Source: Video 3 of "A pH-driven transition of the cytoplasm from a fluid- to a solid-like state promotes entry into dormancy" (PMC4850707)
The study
The authors ask how cells enter a dormant state when energy runs out, and whether the pH of the cytosol influences the physical properties of the cytoplasm. They track organelles and foreign tracer particles in budding yeast and other organisms, and measure cell mechanics.

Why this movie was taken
It belongs to the experiments in which cytosolic pH is manipulated directly. Budding yeast (S. cerevisiae) express GFP-µNS, a viral capsid protein that self-assembles into discrete fluorescent particles in the cytoplasm; particle brightness is used as a proxy for size. Cells sit in a microfluidic flow chamber and are repeatedly exposed to buffers of different pH containing 2 mM DNP, a protonophore that equilibrates internal with external pH. Single greyscale fluorescence panel; cell outlines are not labelled. The printed label names the current medium or buffer (SD-medium in the first and last frames). The printed clock runs from 0 to 702 min over 352 frames, so about 2 min per frame. No scale bar is visible in these frames.

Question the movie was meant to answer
How do the particles behave as the solution around the cells is switched, and on what time scale does any change occur?

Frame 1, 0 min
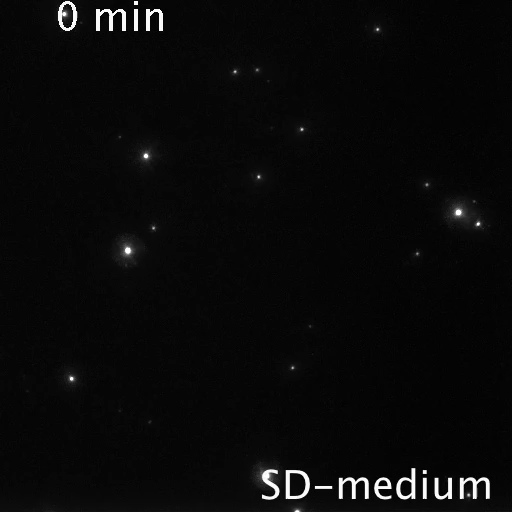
These budding yeast carry GFP-µNS, a reovirus protein that assembles into particles with no known function or partner in yeast, so each particle acts as a passive probe of the cytoplasm around it. In growing yeast, glucose metabolism supplies ATP to the proton pump Pma1, which exports protons and holds the cytosol near neutral even in acidic medium. In bacteria, metabolic activity has been proposed to keep the crowded cytoplasm fluid for large particles (PMC4811765), so the same might hold here. DNP will carry protons across the membrane and bring cytosolic pH toward that of each buffer. Because DNP also uncouples mitochondria and may drain ATP, comparing buffers that all contain it is what isolates the effect of pH.

The cells are now in SD-medium, before any buffer switch, so they are presumably energised and near-neutral inside. GFP-µNS has already assembled: compact foci stand out against an almost dark background, leaving little visible soluble protein. Their wide range of brightness implies a wide range of particle sizes, and larger particles should feel the cytoplasm's crowding most. The faint round glow about the brightest focus may be unassembled GFP-µNS filling its cell, or scattered light. A single frame cannot show mobility; it gives only the starting positions against which later displacement can be judged.

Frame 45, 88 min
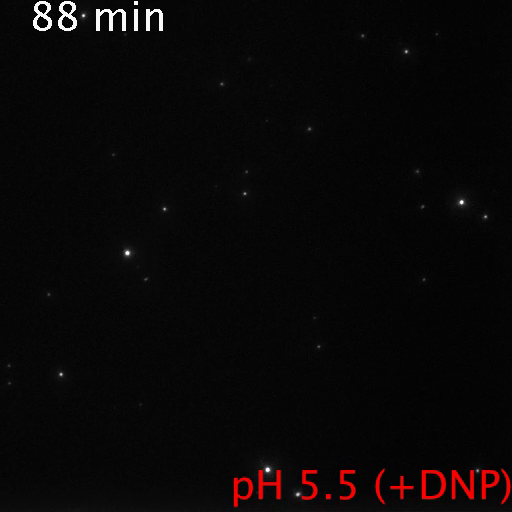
Switching to pH 5.5 buffer with DNP appears to acidify the cytosol and then arrest most particle movement. In SD-medium, particles wandered within small clusters of positions, as expected for probes confined to cells, and new foci came into view. The pH 5.5 label appears at 60 min, with the foci still bright and moving; by 62 min they have dimmed together to roughly a third. Movement fades a little later: the typical 2 min step falls from its SD level to about half by 64 min, a fifth by 66 min and about an eighth by 70 min. Arrest is therefore complete 6 to 10 min after the switch, far faster than cell growth could remodel the cytoplasm.

GFP loses fluorescence as it is protonated, so the dimming probably reports proton entry rather than disassembly, and brightness is no longer a safe proxy for size across buffers. The short lag suggests that the cytoplasm stiffens after acid has entered. Small particles stop as well as large ones, though a very faint one near the upper centre still jitters. The bright particle above the brightest left-hand focus vanishes at 64 min and stays gone, probably because its cell was lost or left focus.

Acid-driven crowding or assembly of cytosolic proteins could trap particles, but an energy drain by DNP could too; a neutral DNP buffer must separate them.

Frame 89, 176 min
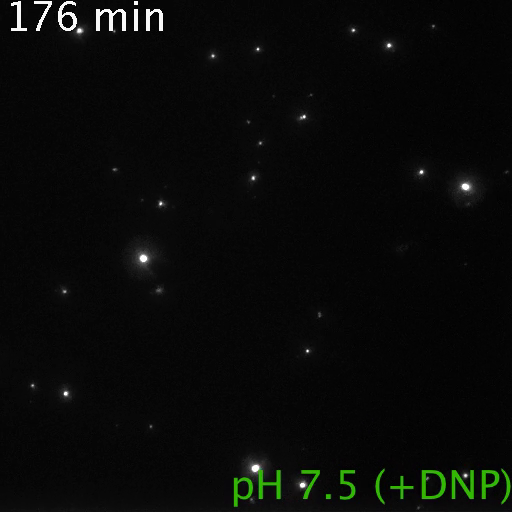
Returning the cytosol toward neutral pH frees the particles, even though DNP is still present. Through 120 min nearly all foci hold their places, so the arrested state lasts as long as the acid does. The pH 7.5 label appears at 120 min; by 122 min the same foci are about three times brighter, and by 124 min they move in differing directions and sometimes back and forth. Whole-field drift cannot explain that, although displacement of the cells themselves may contribute.

Release is fast to begin but slow to finish. The typical 2 min step jumps to about half its SD value between 122 and 132 min, while the GFP signal has already fully recovered, and climbs to near the SD value only by about 160 to 176 min. The rapid brightening fits GFP deprotonation rather than reassembly. The slower gain in mobility suggests that whatever stiffened the cytoplasm dissolves over tens of minutes after pH is restored, though pH could also still be drifting upward in a range where GFP no longer reports it well. Some foci look smeared or doubled, perhaps from movement during the exposure or a close neighbour.

Uncoupling by DNP alone therefore does not arrest the particles, which makes acidification the likelier cause. One caveat is that proton influx, and so ATP spent on pumping, may also be lower at pH 7.5.

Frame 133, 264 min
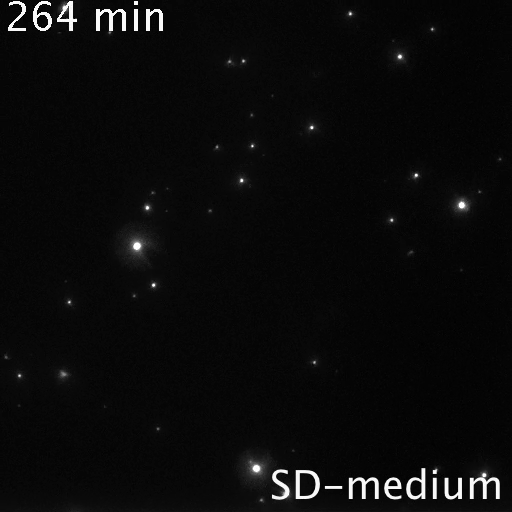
The cytosol finishes recovering its permissive state in pH 7.5 buffer and keeps it after the return to SD-medium, so release from arrest is not a brief rebound. The typical 2 min step reaches the level of the first SD period by about 180 to 200 min, while DNP is still present. Two particles in the upper part of the field repeatedly draw together and separate, and a small particle beside the brightest left-hand focus changes sides relative to its neighbour. Over 20 min each particle visits a small rounded cluster of positions, which suggests wandering within one cell rather than whole-field drift. Some foci blur and sharpen again, probably as they move through the focal plane; the smear near that bright focus now resolves into two particles.

The SD label returns at 240 min without shared dimming, renewed arrest or faster movement: steps are about equal in the 20 min before and after. SD is usually acidic, so with DNP washed out and glucose available, the cells are probably keeping their cytosol near neutral through ATP-driven Pma1, rather than borrowing the buffer's pH. Restoring full metabolism adds no visible mobility beyond what neutral pH had already given, although steps taken over 2 min are limited by cell size and could hide a difference in speed.

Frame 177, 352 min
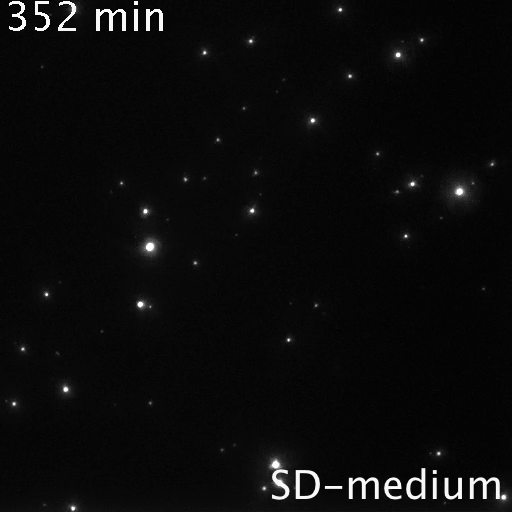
The cells keep a fluid, permissive cytoplasm throughout this interval in SD-medium, so the earlier acid arrest has left no lasting block. Particles continue to change their relative positions. The one below the brightest left-hand focus spreads into a dim smear by 308 min, is compact and bright again by 322 min, and has shifted by 338 min with a small companion. That sequence fits travel through the focal plane better than disassembly and reassembly.

Additional foci come into view, including one beside that brightest focus from 338 min. The cells have probably resumed growth, making GFP-µNS and pushing neighbours apart, though without outlines I cannot separate this from particles entering focus. Slow spreading between foci may therefore be cell displacement rather than cytoplasmic motion.

The glow around the brightest focus can fade and return from one 2 min view to the next, far too quickly for a soluble pool to form and empty. It is more likely out-of-focus or scattered light that changes as the particle moves in depth. With no shared dimming, cytosolic pH is probably being held near neutral.

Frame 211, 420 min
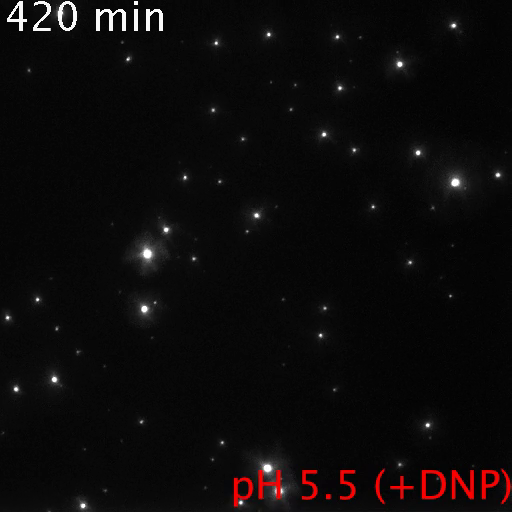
The cytoplasm stays permissive while the cells are in SD-medium, and the second acid challenge has only just begun. Through 408 min particles keep changing neighbours: the one beside the brightest left-hand focus shifts steadily around it, while fainter foci nearby make irregular excursions. The steady shift could be one cell being pushed past another, whereas the irregular ones better suit wandering inside cells. More foci are visible than at 352 min, consistent with continued growth and GFP-µNS synthesis.

The label changes to pH 5.5 with DNP at 420 min, yet the last step, from 418 to 420 min, is as large as those before it and the foci have not dimmed. The buffer has evidently not yet acted: if GFP brightness follows protonation, the cytosol is still near neutral, and the particles are not yet arrested.

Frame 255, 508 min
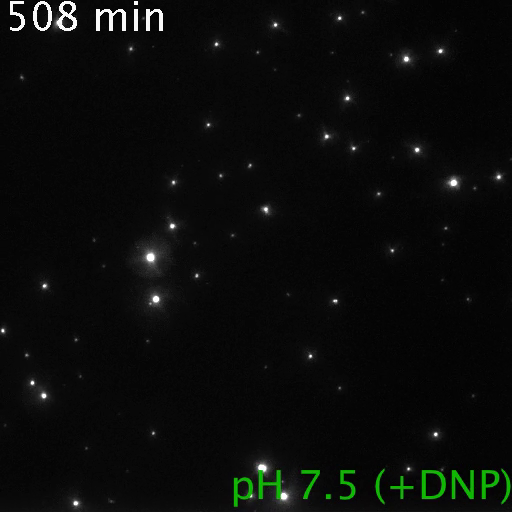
The same cells repeat the full response: acidification locks the particles in place and neutral buffer frees them, so the arrest reflects a switchable state of the cytoplasm rather than cumulative damage. Foci dim together to about a third by 422 min, then movement fades over the next 10 min or so, to a sixth of its SD level by 434 min. Again stiffening lags acid entry. Nearly all particles then hold their places to 480 min, although a faint one low on the right still wanders until about 440 min and the brightest left-hand focus hops once between 442 and 450 min while its neighbours stay.

The pH 7.5 label returns at 480 min, the foci brighten more than threefold by 482 min, and they move again by 484 min. The typical step is about 60% of its SD value at first and about 80% by 508 min, so release again starts at once but completes slowly. The lower-left pair draws together and a small companion changes sides around its larger neighbour. Large and small particles are both released, still in DNP.

These changes are too fast for growth-based remodelling. Lower pH probably brings many proteins nearer their isoelectric points, favouring reversible assembly that traps particles. In other work, eIF2B forms filaments in yeast given DNP and glucose at low but not neutral pH (PMC7358136), while acidifying yeast with sorbate also shrinks them and could tighten crowding (PMC4811765). These frames cannot separate the two.

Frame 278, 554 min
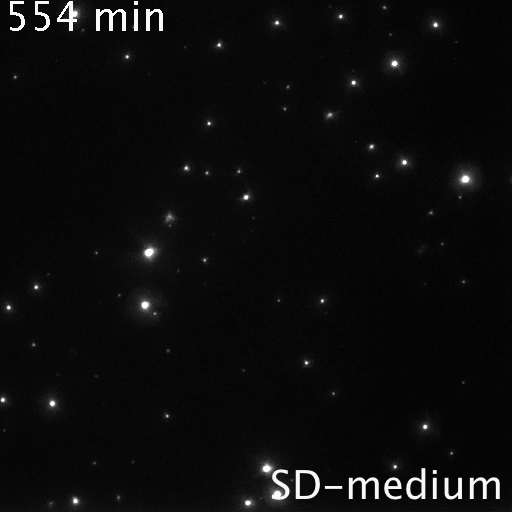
The cells complete their second recovery late in the pH 7.5 exposure and keep a permissive cytoplasm after the return to SD-medium. The typical 2 min step, still reduced at 508 min, reaches its SD level by 520 to 540 min with DNP present, so release again takes about 40 min to finish. A small particle among the upper-right group moves back and forth by 538 min, and keeps doing so in SD. Such reversals suit wandering inside a bounded cell volume better than steady displacement by growth.

The SD label returns at 540 min with no shared dimming and no rise in movement; steps before and after are about equal. A near-neutral cytosol is probably being passed from buffer-imposed to Pma1-maintained control. As before, restored metabolism adds no visible mobility at these 2 min intervals, where cell size limits each step.

The lower-left pair, close at 516 min, separates abruptly between 530 and 532 min and stays apart. The two particles may therefore occupy neighbouring cells, so their earlier approach is weaker evidence for motion within one cytoplasm. The particle above the brightest left-hand focus smears at 554 min, probably through movement or defocus.

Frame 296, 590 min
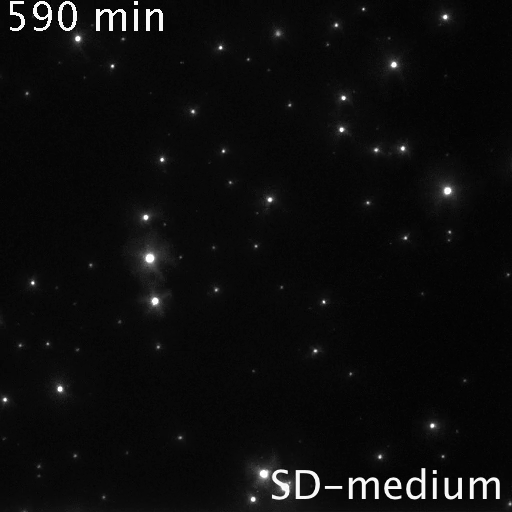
The cells keep a permissive cytoplasm through this second SD-medium period, and the particles move in two patterns that probably have different causes. The compact particle to the right of the brightest left-hand focus, and above it, moves back and forth within a small area until 584 min. It then leaves that area in three successive 2 min steps by 590 min, while several of its neighbours barely move. The back-and-forth fits excursions through a crowded but fluid cell interior; the one-way departure could be the particle crossing to another part of its cell, or the cell itself sliding past its neighbours. Two small particles beside it also change their arrangement between 572 and 578 min.

By contrast, the particle above the brightest left-hand focus sharpens from a smear into a compact spot and settles almost directly above it. The upper-right pair changes alignment over many minutes. Cell growth and rearrangement may carry these particles along.

Halos around some bright foci strengthen without uniform dimming or arrest, again suggesting defocus and a cytosol that remains near neutral.

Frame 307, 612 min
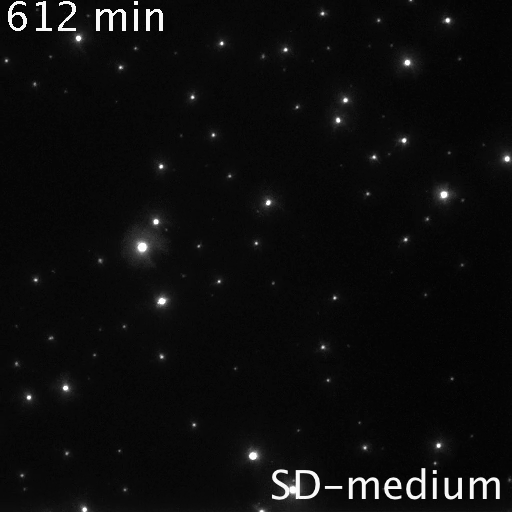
The cells keep a fluid, near-neutral cytoplasm in SD-medium, one that lets even very large particles travel. The brightest left-hand particle, which only crept during the second acid exposure, holds roughly its place until 604 min, then steps toward the particle above it by 608 min while the bright particle below barely moves. The close pair in the upper right draws together by 594 min, separates by 600 to 604 min and closes again by 608 min. Such reversals within minutes are too rapid for growth-driven separation and favour wandering inside cells, although cells shifting in the chamber could contribute.

A small companion closes in on the bright particle below the brightest one until they overlap at 612 min, which could be projection rather than fusion. Several particles smear together at 594 min and are compact again by 598 min, so that is a brief focus shift, not disassembly. Particles also appear near the field edges, perhaps pushed in by growing neighbours.

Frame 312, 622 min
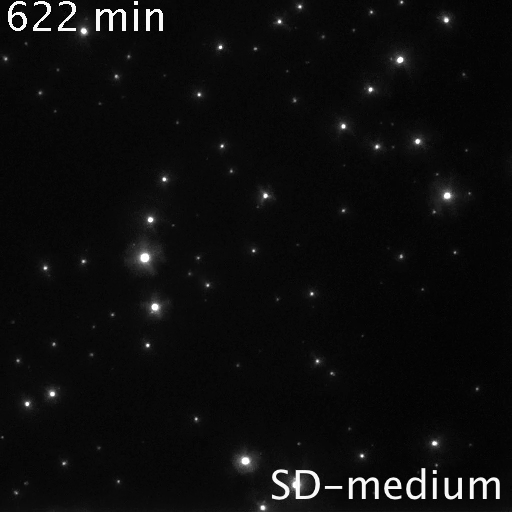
The cells keep a permissive, presumably near-neutral cytoplasm in SD-medium, and consecutive 2 min views show particles stepping and reversing faster than growth would carry them. A particle above and right of the brightest left-hand focus jumps toward its faint neighbour between 614 and 616 min, comes closest around 616 to 618 min, then backs partway off. A small particle beneath the left-hand bright group smears at 614 min, lies nearer that group at 616 min and then retreats, as expected for movement within a bounded cell volume.

Size does not exclude motion: the brightest particle drifts back away from the one above it, largely undoing its earlier approach. The companion that overlapped the bright particle below reappears on one side at 618 min and on the other at 620 min, supporting projection over fusion. The upper-right pair separates mainly between 618 and 620 min. Shifting cells could contribute, but the uncoordinated reversals favour intracellular wandering. Without shared dimming, nothing suggests renewed acidification.

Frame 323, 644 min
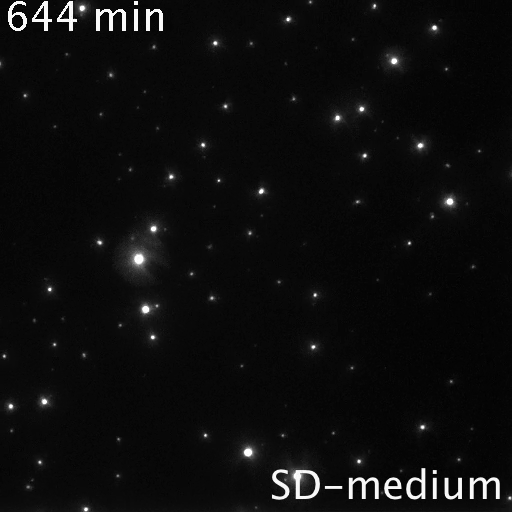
The cells keep a fluid, permissive cytoplasm in SD-medium, and even their largest particles make out-and-back excursions. The brightest left-hand particle moves toward the one above it by 630 min, stays close until 640 min, then retreats by 644 min. The bright particle below it shifts away until 632 min, then drifts back. Neither follows the steady outward path expected from growth alone, so they are probably pausing and stepping within bounded cell volumes, although cells rocking in the chamber could contribute.

The small companion of that lower particle wanders well clear of it by 630 to 632 min, nearly touches it again at 640 min and lies to its side at 644 min. This return, after a clear separation, strengthens the case for projection rather than fusion, and suggests the two may share a cell.

The foci show no shared dimming or arrest, so Pma1 is presumably still holding the cytosol near neutral. More than an hour and a half after DNP was withdrawn, the second acid arrest has left no visible lasting block.

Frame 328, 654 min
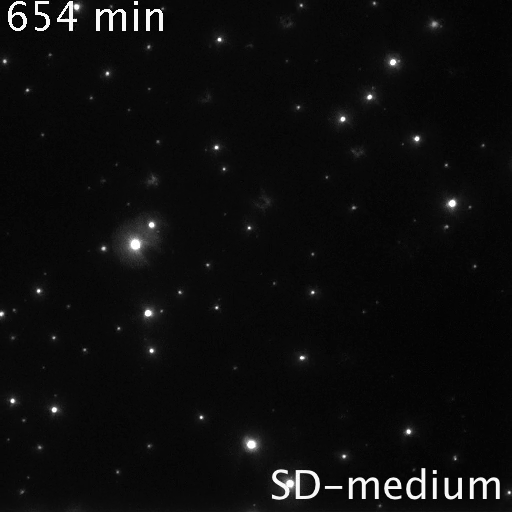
The cells keep a permissive, presumably near-neutral cytoplasm in SD-medium, and several particles now become irregular smears while their neighbours stay compact. Particles above and to the right of the brightest left-hand focus change one after another from 646 to about 650 min, and several remain diffuse at 654 min. Unlike the brief blur near 594 min, when several particles smeared together and then recovered together, this is staggered: particles or whole cells are probably leaving the focal plane, perhaps lifted by crowded neighbours, or particles are wandering during the exposure. Disassembly is less likely, since one particle to the right of the lower bright focus smears at 652 min and is compact by 654 min.

Nearby, two faint particles draw together by 652 min and are well apart at 654 min, a reversal too fast for growth. The brightest particle approaches the one above it again, with its largest step after 652 min, but both shift the same way then, so cell displacement may contribute. Nothing suggests renewed acid arrest.

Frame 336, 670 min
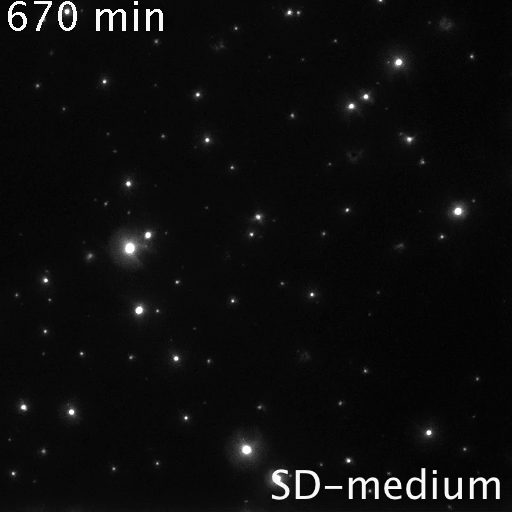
The cells keep a permissive, presumably near-neutral cytoplasm in SD-medium, with rapid local excursions alongside slower movement that probably comes from cell displacement. The particle above the brightest left-hand focus swings around to lie almost beside it by 660 to 662 min, then moves partway back. The small companion of the bright particle below closes in at 656 min and then moves off again. Such reversals suit wandering within a cell better than growth.

By contrast, the particle beneath that bright one moves away from it from 656 min onward, with one brief return at about 662 min when the bright particle itself shifts, and the lower-left pair ends up displaced in the same direction, as expected if growing neighbours push cells along.

Two of the smeared particles become compact: one by 656 min, the other by about 662 min, before opening into a ring at 666 to 668 min and tightening again at 670 min. This argues for movement through focus, rather than disassembly or blur during exposure. Other particles smear by 670 min without shared dimming or arrest, so nothing suggests acidification.

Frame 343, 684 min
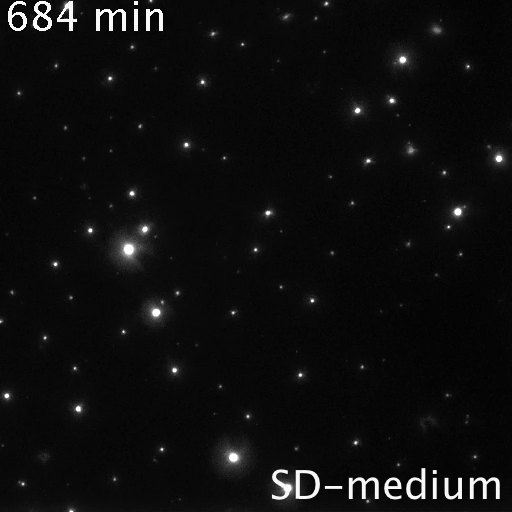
The cells keep a permissive, presumably near-neutral cytoplasm in SD-medium, and their particles now also move in depth. The particle opened into a ring in the upper right is compact again by 674 min, and a diffuse one in the lower centre by 678 min. The upper member of the central pair smears from 672 to 680 min and recovers by 682 min, while a lower-right particle, compact until 674 min, smears, partly tightens and then opens into a ring by 682 min. Such out-of-step loss and return strengthens focus travel over disassembly, though whole cells could be tilting or lifting.

The companion of the bright particle below the brightest swings from beside it to above it, and the upper-right pair closes slightly, then separates mostly after 682 min, as expected for wandering in fluid cytoplasm. The particle left of the brightest one first drops slightly, smearing at 672 min, and climbs past it only after about 678 min. A bright particle at the right edge slips out of view around 670 min, is back by 674 min and then wanders only a little. Cells shifting in a growing population, or wandering near the edge of view, could produce both.

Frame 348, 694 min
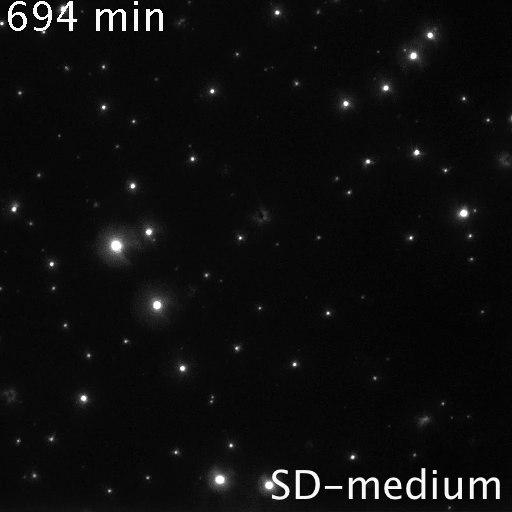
The cells keep a permissive, presumably near-neutral cytoplasm in SD-medium, where particles enter and leave focus independently. Two diffuse upper-right particles are compact by 690 min, while the upper member of the central pair opens into a ring at 688 min and stays diffuse; the bright right-edge particle and one at the left edge blur only at 694 min. This asynchrony still favours movement in depth, by particles or whole cells, over disassembly.

Cell displacement probably explains other changes. The large particle near the bottom shifts steadily until 690 min and then nearly stops. The particle left of the brightest one is gone at 692 min, when one of similar brightness appears much farther left; if they are the same, the long jump suggests that a loosely held cell moved.

The brightest particle draws away from its upper-right neighbour, while the upper-right pair alternates between closing and separating before ending farther apart, which better suits bounded wandering. Nothing resembles the shared dimming and arrest of acidification.

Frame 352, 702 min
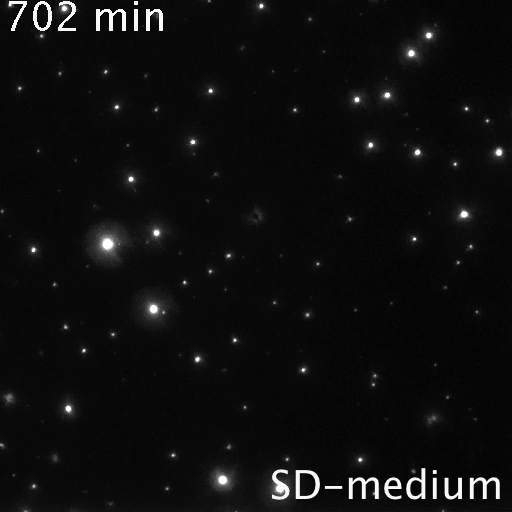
The cells end the movie with a permissive, presumably near-neutral cytoplasm, more than two and a half hours after DNP was withdrawn. The companion of the bright particle below the brightest emerges beside it at 696 min, moves clear by 698 min, then lies above it at 700 min and below it at 702 min, as expected for wandering in a bounded, fluid cell interior. The upper-right pair widens slightly and then closes. The brightest particle keeps drawing away from its upper-right neighbour after 696 min, which could be cell displacement.

The right-edge particle is compact by 696 min, while the upper member of the central pair stays an open ring to the end, so particles still sit at different depths. The bright particle that appeared far to the left is gone from the field by 696 min, as expected if a loosely held cell was carried away.

Across the movie, each pH 5.5 exposure dims the particles within one 2 min interval and arrests them over roughly 6 to 12 min. Neutral buffer restores brightness within one interval and starts movement at once, despite DNP, but full mobility takes about 40 min or more. Cytosolic pH therefore probably controls a reversible fluid-to-solid-like transition. The molecular cause, perhaps protein assembly, remains unseen.

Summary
In growing yeast, the proton pump Pma1 uses ATP to keep the cytosol near neutral, and GFP-µNS particles, which have no known yeast partner, wander through a fluid cytoplasm. DNP carries protons across the membrane, bringing cytosolic pH toward that of the buffer. Particles moved in SD-medium until the first switch to pH 5.5 at 60 min. They dimmed by 62 min and were nearly all still by 66 to 70 min, staying so to 120 min. In pH 7.5 buffer with DNP still present, they brightened by 122 min and moved by 124 min, reaching their SD mobility by about 180 to 200 min; SD from 240 min changed nothing visible. The second acid switch, at 420 min, produced dimming by 422 min and arrest by about 432 min, lasting to 480 min. Neutral buffer restored brightness by 482 min, movement by 484 min and full mobility by 520 to 540 min, and movement continued in SD from 540 to 702 min. Acidification therefore probably drives a reversible shift toward a solid-like cytoplasm. Pma1 presumably restored near-neutral pH in SD. Acid-driven protein assembly or tighter crowding could trap the particles, but this movie shows neither. In a companion movie of the study (Video 8), Gcn3-GFP, an eIF2B subunit, visibly forms filaments at pH 5.5 with DNP while GFP-µNS dims, and the filaments have almost all dissolved within 20 min of the return to SD.

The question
The movie answers both parts. Particles arrest at pH 5.5 and move at pH 7.5, twice, both with DNP, so uncoupling alone does not stop them. Dimming and brightening take no more than one 2 min interval after each label change. Arrest lags acid entry, completing about 6 to 12 min after the switch, when the typical 2 min step is about a seventh of its SD value. Release starts within about 4 min of the switch at half to 60% of SD mobility and completes only after about 40 min or more. Returning to SD adds no further mobility, so neutral pH appears sufficient at this time resolution. Cell size limits each 2 min step, so differences in speed may be hidden. Without outlines, cell displacement cannot be fully separated from intracellular motion, and ATP levels may differ between buffers.

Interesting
1. GFP-µNS dims to about a third across the field in acid and recovers at pH 7.5. GFP protonation probably makes the particles a built-in pH sensor, which also undermines brightness as a measure of size across buffers. I am fairly confident; a calibrated ratiometric pH sensor imaged with a pH-insensitive tag on µNS would test it.

2. The mechanical response lags the pH signal: arrest takes minutes after dimming, and full release tens of minutes after brightening. Material probably assembles quickly in acid and dissolves slowly, as pH-triggered eIF2B filaments might (they form in yeast in DNP with glucose at low but not neutral pH, PMC7358136). Slow completion of the pH change is an alternative. Confidence is moderate; pH and particle tracking in the same cells at second intervals would decide.

3. Arrest catches small as well as large particles, yet a few faint ones kept wandering early in acid and the brightest hopped once in the second exposure. Very small particles may slip through the stiffened cytoplasm, or cells may differ in how fast they acidify. Confidence is low; single-cell pH and size-resolved tracking with cell outlines would decide.

4. Detectable foci rise from about 30 at 0 min to about 70 at 352 min, 115 at 590 min and 160 at 702 min. Cells probably survived acidification, resumed growth and made new GFP-µNS, as brightfield Video 2 shows cells filling the field after the same kind of exposure, although inflow of cells and focus changes contribute. Confidence is moderate; lineage tracking, with and without cycloheximide, would separate these.

